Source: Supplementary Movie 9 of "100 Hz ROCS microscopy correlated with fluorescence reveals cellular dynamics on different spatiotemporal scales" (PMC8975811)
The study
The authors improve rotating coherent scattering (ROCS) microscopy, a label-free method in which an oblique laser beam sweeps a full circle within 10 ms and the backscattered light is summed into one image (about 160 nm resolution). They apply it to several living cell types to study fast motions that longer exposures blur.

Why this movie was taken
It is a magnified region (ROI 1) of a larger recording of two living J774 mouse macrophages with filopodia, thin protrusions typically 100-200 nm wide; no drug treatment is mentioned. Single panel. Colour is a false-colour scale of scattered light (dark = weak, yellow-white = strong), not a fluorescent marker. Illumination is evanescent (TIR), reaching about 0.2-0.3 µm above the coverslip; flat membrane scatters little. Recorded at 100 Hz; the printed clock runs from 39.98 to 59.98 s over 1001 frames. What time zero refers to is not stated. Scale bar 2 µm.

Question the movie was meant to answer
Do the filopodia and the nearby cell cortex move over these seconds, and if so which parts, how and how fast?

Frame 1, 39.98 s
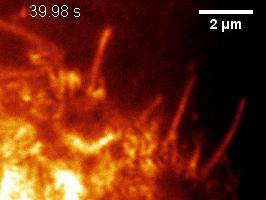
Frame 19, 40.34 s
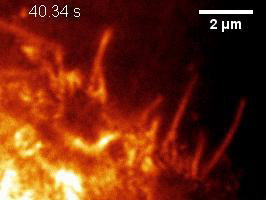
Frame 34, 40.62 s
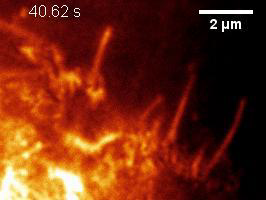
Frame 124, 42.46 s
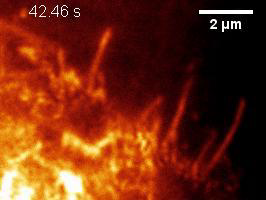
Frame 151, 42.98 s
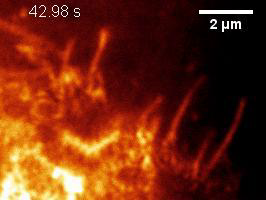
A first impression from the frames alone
Beneath the V/arc flicker, the ridge may slowly become a continuous U-shaped rim around a darkening bay. The notes describe flicker without a trend, but first and last frames differ. At 39.98 s the ridge is an isolated shallow V and the area on its outward side scatters moderately. From about 48 s that area looks darker and a thin line runs from the compact strong scatterer down to the inner end of the ridge. At 59.38 and 59.98 s ridge, line and outer extension form a fairly continuous U. A slow reorganisation over 10-20 s would be distinct from the subsecond flicker. Possible processes are a concave cell edge pulled between two anchored sites, a membrane sheet lifting from the glass, or the edge of a ruffle or cup. Cup formation is a guess; no particle is visible.

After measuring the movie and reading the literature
A bright cell ridge lengthens and slides inward
In one macrophage edge region filmed for 20 seconds, a bright line slid about a tenth of a micrometre inward and its ends brightened, but it did not bend further or become a fully continuous rim, and the dark patch beside it dimmed only a little, which looks like ordinary slow remodelling.

First, the limits. This is one ridge in one recording. There is no actin or membrane label and no height measurement, so its composition and the cause of its movement are untested. The parent movie covers 0-12 s, so the start of any trend before 40 s cannot be seen.

The reader suspected that a bright V slowly becomes a continuous U around a darkening bay. Most of that description fails. The V does not bend: its depth is constant (z=-0.5). The rim does not become fully continuous: once overall brightness is normalised, the weakest point along the path from left wall to outer extension stays at 214-232 and the path length stays at 104-107 px. The wall was already present at 40 s. The bay core dims by 4%, partly recovers, and sits at the 10th percentile of same-size patches; it is 8% against an outside background that rose about 5%.

What survives is smaller. Five of five ridge segments move inward, about 80 nm in 16 s or 5 nm/s. This is 2.2 px, against a maximum of 0.56 px in 45 patches away from the ridge area, and a background spot that moves 0.08 px. The path is not smooth: the vertex retreats around 49 s. It is also not the only moving part: a bright spot at lower left shifts about 2 px, and the Filo 3 tip edge moves 1.4 px. The gap at one end and the extension at the other brighten by 36% and 33%, about the 96th percentile of patches. The stretch of rim brighter than a fixed level lengthens from 72 to 90 px, mostly before 48 s. That probably gave the impression of a U.

Of four other movies, one contains a loosely similar arc, which shifts about 150 nm in 10 s in the opposite sense. None shows the U-shaped end state. In the same region at 0-12 s, patches change by as much or more, and two dark compartments brighten.

The best explanation, inferred at about 65%, is routine slow remodelling of cortex or ruffle base near a cell-cell junction. Loss of contact with the glass, or an interference effect on brightness, cannot be excluded. A tension-shaped free edge or a closing cup fits poorly.

The source paper treats this region only as fast filopodia activity, and its supplement does not describe the change. The nearest paper opened, PMC4964612, reports inward and outward cortical signals in the same cell line by the same method. What remains new is one measured speed without beads, so interest is low.

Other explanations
(a) Membrane lifting from the glass in the bay: would dim an evanescent image. For: -4% raw, -8% relative to background. Against: partly reversed, 10th percentile of patches, right part does not fall, and two dark compartments in Movie 8 brighten over 12 s (143 to 178, 138 to 168). No height channel. About 12%.
(b) Concave edge under line tension between anchors: predicts deepening or arc; depth constant; the bay (about 165) is brighter than outside background (61 nearby, 1 far), so the ridge is probably not the free edge (inference). No force or adhesion data. About 7%.
(c) Ruffle or macropinocytic cup: predicts closure; the weakest link does not rise and the ridge moves away from the bay. No 3D data. About 4%.
(d) Coherent-imaging effect on brightness from height or neighbouring scatterers: cannot be excluded; the supplement notes thickness-dependent bright/dark transitions, in brightfield mode. Less able to explain five of five segments moving together. About 9%.
(e) Drift, gain or bleaching: drift excluded by the spot and the 45-patch null; a gain rise of about 5% is too small for +33-36%; bleaching does not apply to scattering. About 3%.

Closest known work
PMC4964612 (opened), nearest: TIR-ROCS of J774 macrophages, intensity signals moving inward and outward from actin-cortex reorganisation and directed inward transport after bead binding. Same cells, method and kind of process. Left as new: one measured ridge moving at about 5 nm/s at constant depth without beads.
PMC8391736 (opened): invaginated actin arcs in U2OS cells set by line and surface tension; similar shape, different cell and scale.
PMC8355319 (opened): macrophage ruffles sealing into macropinosomes in 3D; here nothing closes.
PMC8975811 (source, opened): same recording, fast activity only.
PMC11507850 and PMC5481797 (ruffles, dorsal ruffles): openings seen only.

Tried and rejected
Curvature increase: flat. Continuous rim: weakest link and path length do not change; this replaces my earlier weakest-link figure of 262 to 344, which covered only the short wall-to-ridge gap and was not gain-normalised. New wall from 48 s: already there at 40 s. Strong bay darkening: 10th percentile. Drift: rejected. Onset in the parent: clip ends at 11.96 s; ROI located by template matching (r=0.91) but the ridge is not recognisable there. The per-column ridge trace fails beyond x about 65 and 118, so end positions are not quoted. Patch nulls use overlapping patches, so percentiles are descriptive.

